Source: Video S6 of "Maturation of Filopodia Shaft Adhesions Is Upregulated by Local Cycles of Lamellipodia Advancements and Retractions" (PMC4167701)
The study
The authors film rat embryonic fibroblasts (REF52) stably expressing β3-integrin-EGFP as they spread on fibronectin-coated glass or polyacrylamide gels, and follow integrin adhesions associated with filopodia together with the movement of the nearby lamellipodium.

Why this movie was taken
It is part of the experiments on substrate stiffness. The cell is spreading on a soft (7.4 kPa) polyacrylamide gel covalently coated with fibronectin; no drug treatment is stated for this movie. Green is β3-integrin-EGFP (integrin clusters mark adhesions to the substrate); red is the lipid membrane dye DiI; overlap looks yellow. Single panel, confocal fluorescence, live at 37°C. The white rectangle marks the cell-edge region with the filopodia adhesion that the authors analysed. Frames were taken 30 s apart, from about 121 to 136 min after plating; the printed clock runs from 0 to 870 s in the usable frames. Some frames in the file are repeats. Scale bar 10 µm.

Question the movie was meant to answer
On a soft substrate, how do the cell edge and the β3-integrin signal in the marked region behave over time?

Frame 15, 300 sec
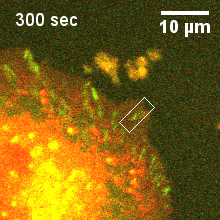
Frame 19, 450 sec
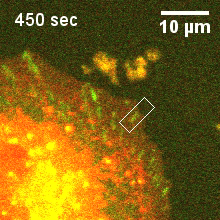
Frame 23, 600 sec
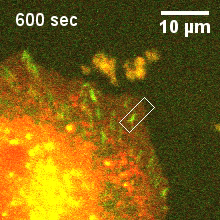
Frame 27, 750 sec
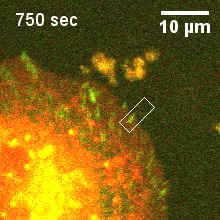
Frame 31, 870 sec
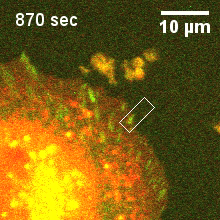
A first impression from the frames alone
Protrusion may alternate between neighbouring edge sectors, possibly as a lateral wave. Seen: at 270-300 s the marked lobe is out while the margin on both sides draws back. By 390-450 s the lobe has shrunk and the notch toward the upper pair fills. At 570-600 s the lobe is out again while the margin several micrometres below is flatter. After its collapse at 630 s, membrane beside the upper pair advances by 750 s, and the lower margin looks rounder at 720-870 s, leaving a dent at the marked streak. Inference: neighbouring sectors may compete for membrane tension or actin regulators, or a protrusion wave may travel along the edge. The fluctuation at the marked site would then be partly imposed by its neighbours instead of by its own adhesion. Lateral protrusion waves are known in other spreading cells; 30 s sampling and gaps in the series make direction uncertain here.

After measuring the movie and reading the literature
One edge bulge grew while both flanks retreated
In one fibroblast on a soft gel, a stretch of the cell edge bulged out twice; both flanks pulled in during the first bulge but only the upper flank did during the second, which fits ordinary bulges forming and shifting along the edge but does not establish a wave or competition between neighbours.

The claim needs three tests: that neighbouring edge sectors oppose each other, that this repeats, and that one sector drives another. The first is mixed, the second failed in 0 of 4 movies, and the third cannot be run on this film.

What is seen comes from one cell and two bulges. After removing repeats and 1.5 um of drift, the marked lobe advanced about 2 um between 210 and 270 s while the notch above fell 0.5-1.6 um and the shoulder below about 1 um; the quiet margin moves 0.17 um per frame. By 390 s both flanks had recovered and the lobe tip had drawn back. In the second bulge, 540-600 s, the upper side again retreated but the lower shoulder advanced with the mark, and from 420 to 540 s mark and upper side had advanced together. When the lobe collapsed at 630 s the shoulder fell with it; the upper side came out only by 720 s. So both flanks oppose in 1 of 2 bulges, the upper flank in 2 of 2. The late rounding of the lower margin is not shown.

Statistics are weak. Mark and upper sector have velocity r=-0.40 at zero lag (p=0.011, uncorrected), but displacement r=-0.15, and mark against lower shoulder is not significant. Remote sectors give peaks as large. Velocity correlation along the edge reaches -0.18 at 9 um (p=0.009, or 0.05 over a longer arc); without the first lobe it is -0.06 near that distance and the minimum moves to 12.6 um. A steady wave is marginal (p=0.04), with the opposite direction close behind, although a planted 0.6 um wave is found in 97% of trials. Downward travel before 450 s does not persist. The other movies are weak negatives: short arcs on glass, a poor fit on the other soft-gel cell, no planted control.

Fig 4D-c shows the marked strip alone, with both lobes and the collapse; Fig S3 shows adhesion growth. The passages read do not discuss neighbours. Random bulges that split and slide along cell edges, and lateral waves, are reviewed in PMC3914813; what remains is one further example on soft gel.

My reading is ordinary bulge dynamics. Cause is untested: competition for tension, adhesion pinning and chance all remain. One caution follows as inference: a narrow strip crossed by a shifting bulge could look like local cycling at an adhesion. More soft-gel cells, sampled at 3-5 s with an actin marker, at sites with and without adhesions, would decide.

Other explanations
1. Independent local fluctuations that happened to oppose (about 16%). For: two events, 1 of 2 with both flanks opposed, 0 of 4 repeats, uncorrected p values, remote sectors correlate as strongly. Against: block-shift null p=0.009-0.05.
2. Competition through membrane tension or shared actin regulators (about 10%). For: both flanks at 210-270 s, r=-0.40 with the upper sector. Against: lower shoulder moves with the mark in the second lobe; summed edge position over 20-47 um is not conserved (-0.5 to +0.6 um), though conservation is not strictly required; tension is described as a long-range inhibitor. No tension or actin readout.
3. A steady one-direction lateral wave (about 6%). For: downward score before 450 s. Against: p=0.04 overall, opposite direction nearly equal, not kept after 450 s.
4. Adhesions pinning the edge, or debris deflecting it near the upper pair (about 4%). Not tested; the upper segmentation is least safe there.
5. Imaging artefact (about 4%). Repeats and the box line were removed and drift is too small for the 1-2 um changes; a lobe lifting from the focal plane cannot be tested in a single plane.

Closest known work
Nearest opened: PMC3914813 (passages), Formation of Transient Lamellipodia, a model paper that reviews lateral waves around spreading cells (Döbereiner 2006) and the V-state of Machacek and Danuser 2006. Same: kind of movement. Different: no integrin adhesion or soft gel in the passages read. Left as new: only one further example, one cell on 7.4 kPa gel beside a young filopodial adhesion.
PMC3305346 (passages): cites wave-like protrusion as common in slow-moving cells; own data Dictyostelium.
PMC4900667 (passages): tension lets protrusions compete in neutrophils; long range.
PMC9033267 (passages): leading-edge fluctuations in HL-60 relax by lateral spreading of branched actin; no retraction.
PMC4167701: source, opened.
PMC3542403 (wave review) could not be opened. The two 2006 originals were not opened.

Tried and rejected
Polar edge map: box line and debris spoiled it. First normal map: background was taken as the cell; its edge results were discarded and redone, its drift check kept. Single-speed wave: marginal, direction not kept. Conserved edge area: not seen. First multi-movie run crashed, redone in a check. Not run: planted opposition as positive control for the spatial correlation; lateral-wave score in the other movies.

